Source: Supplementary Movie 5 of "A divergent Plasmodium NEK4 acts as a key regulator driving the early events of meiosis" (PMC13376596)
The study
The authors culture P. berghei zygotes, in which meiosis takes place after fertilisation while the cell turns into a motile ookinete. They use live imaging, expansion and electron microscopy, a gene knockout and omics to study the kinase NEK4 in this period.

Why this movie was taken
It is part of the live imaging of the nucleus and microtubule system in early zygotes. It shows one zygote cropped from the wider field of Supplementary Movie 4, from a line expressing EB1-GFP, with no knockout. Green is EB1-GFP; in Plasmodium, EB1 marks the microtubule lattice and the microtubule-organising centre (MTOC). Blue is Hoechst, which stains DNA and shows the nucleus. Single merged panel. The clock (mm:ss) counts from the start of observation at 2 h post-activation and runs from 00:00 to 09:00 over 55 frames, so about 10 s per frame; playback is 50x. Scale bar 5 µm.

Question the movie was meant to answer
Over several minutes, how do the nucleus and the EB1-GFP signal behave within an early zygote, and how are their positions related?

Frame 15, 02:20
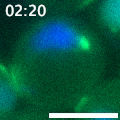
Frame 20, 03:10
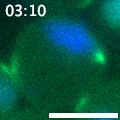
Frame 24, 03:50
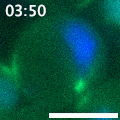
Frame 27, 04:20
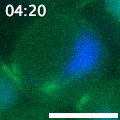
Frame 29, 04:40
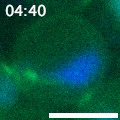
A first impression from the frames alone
One MTOC leads the interphase-looking nucleus through a complete circuit of the zygote. Seen: the EB1 focus leaves its position beside the cell edge at 02:20, goes once round the cell in one rotational sense, and is back near that position by 07:20. The nuclear tip usually points at it, and the nuclear body bends, pivots and then catches up. There is no second pole or spindle. Established: MTOC-led nuclear movement occurs in fission yeast meiosis, where it aids homologue pairing. Inference: force enters the nucleus through the MTOC during the meiotic period. Unlike the fission yeast back-and-forth along a long axis, a round cell with no long axis may convert cortical pulling into orbiting. The function is unknown, and this cell is among the most mobile in the wider field.

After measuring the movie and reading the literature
Malaria zygote: MTOC circles once, then swings back
In 1 of 15 tracked malaria zygotes, the microtubule-organising centre went almost exactly once round the cell with the stretched nucleus following, but the motion then reversed, with the nucleus moving off and the organising centre trailing, so it looks like a wide swing and not a steady orbit.

After fertilisation the malaria zygote enters meiosis while still round, and its nucleus becomes mobile. The first reader saw the MTOC lead the nucleus once round the cell and suggested that a round cell turns cortical pulling into orbiting.

The test that counts most goes against orbiting: a full circuit is seen in 1 of 15 tracked cells, and in that cell it reverses at once. Tests of mechanism (3D tracking, microtubule or dynein inhibition, chromosome markers) cannot be made with these movies.

The circuit itself is real. The EB1 focus, tracked in every frame, turned 353° clockwise between 02:20 and 07:20 and ended 0.6 µm from its start, whichever of five cell centres was assumed. Peripheral EB1 marks stayed in place. The nucleus followed through about 326° without closing the loop. During the tour its displacement pointed at the MTOC (mean cosine 0.95). The time lag was 0 to 20 seconds with a broad peak, so direction, not delay, supports leading. In this 2D view the focus dims at frame 27, so the path may leave the rim.

From 07:20 to 09:00 the MTOC swung back by about 120° and the nucleus by 76 to 99°. The nucleus now moved away from the MTOC (mean cosine -0.60), both its ends shifting more than 2 µm, and the MTOC trailed. Tilt could explain part of this. In 14 neighbours, sustained MTOC-first moves occur in 6 and sustained moves away in 7; a trailing, co-moving MTOC occurs in 6, or 4 of 12 without doubtful tracks. Fast windows split 70 toward and 59 away. These are automatic counts from one field.

The best account is a horsetail-like swing of unusual amplitude, which is essentially the authors' interpretation. They report that the MTOC leads, the nucleus is drawn out, whole-cell rotation is excluded and dynein is suspected. Fig. 2b traces this same zygote and Fig. 2d draws a two-headed arc. Supplementary Fig. 4 shows fixed and still images only. I found no mention of the near-360° excursion or the trailing MTOC. Reviewers asked for dynein inhibition; this was deferred. Fission yeast is the close parallel, and meiotic nuclear rotation is known in mouse, maize and Drosophila.

What may be worth following is the return. If the nucleus can retreat with its MTOC behind it, towing through the MTOC is not the only force. Recoil, microtubule pushing and perinuclear pulling are untested; 3D tracking with labelled microtubules, and dynein inhibition, would separate them.

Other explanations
1. Whole-cell rotation. For: round, loosely held cell. Against: peripheral EB1 marks stay in place, and the authors argue the same. About 3%.

2. The circle is partly a projection: the MTOC crosses over or under the cell. For: single 2D panel; dim focus and radius 1.6 µm at frame 27. Against: winding is the same for five centres. About 30% for part of the path; it changes the geometry, not the occurrence of motion, and can coexist with the best explanation.

3. A sustained orbiting mode set by the round shape. For: one near-360° turn. Against: reversal by about 120°, 0 of 14 neighbours. About 7%.

4. Tracker jumped to another EB1 spot. For: EB1 marks lie near the path at frames 27-30. Against: overlay of every frame, nuclear tip points at the focus. About 3%.

5. Unfertilised female, or light/Hoechst effect. For: no fertilisation marker here. Against: few moving nuclei at 0 hpa, more at 2-4 hpa (Fig. 2c). About 5%; not tested in this cell.

6. Trailing on the return is 3D tilt or nuclear shape change. For: 2D centroids, elongated nucleus that pivots. Against: both nuclear ends shift more than 2 µm. About 30% that this explains much of it.

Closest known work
Nearest: PMC13376596 (source, opened): same cell, same MTOC-led movement, same horsetail comparison. Left as new: the near-360° MTOC excursion (1 of 15 cells) and the return with the MTOC trailing.

PMC12776498 (its preprint, opened): same; the abstract says 'driven by the MTOC', which became 'MTOC-associated' in the final paper.

PMC1885245 (fission yeast review, opened): SPB and horsetail nucleus oscillate between cell poles, cortical dynein anchored by Mcp5/Num1. Same: one organising centre moves an elongated meiotic nucleus and reverses. Differs: elongated cell.

PMC11252379 (Arabidopsis, opened): excludes nuclear rotation there and states that it is found in mouse, maize and Drosophila. Same: meiotic nuclear rotation is known. Differs: it describes rotation of the nucleus, here the nucleus travels round the cell.

Christophorou et al. 2015, 'Microtubule-driven nuclear rotations promote meiotic chromosome dynamics': seen only in the preprint's reference list, not opened.

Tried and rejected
Changing the assumed cell centre: circuit angle unchanged. Changing the nuclear threshold: cosines unchanged. A second orbiting cell: cells 6 and 10 give wide angular ranges (501° MTOC winding, 375° orientation), but the MTOC is near the chosen centre or over the nucleus, so the angle is unreliable and no tour of the rim is seen. Cells 4 and 12 may contain tracking errors. Movie 4's copy of this cell gives a different net MTOC angle (-190° over the movie, range 356°) from the crop (-217 to -237°), with an approximate centre. Trailing test with stricter rules: 10 runs in 6 of 14 neighbours, many only 2-3 windows long, so individually weak; cell 5, fully viewed, is the clearest. Knockout Movie 10 and control Movie 8 have 10 frames over 90 s and no MTOC label, so cannot test circuit or leading. Literature search for orbiting in Plasmodium found only the source and its preprint.

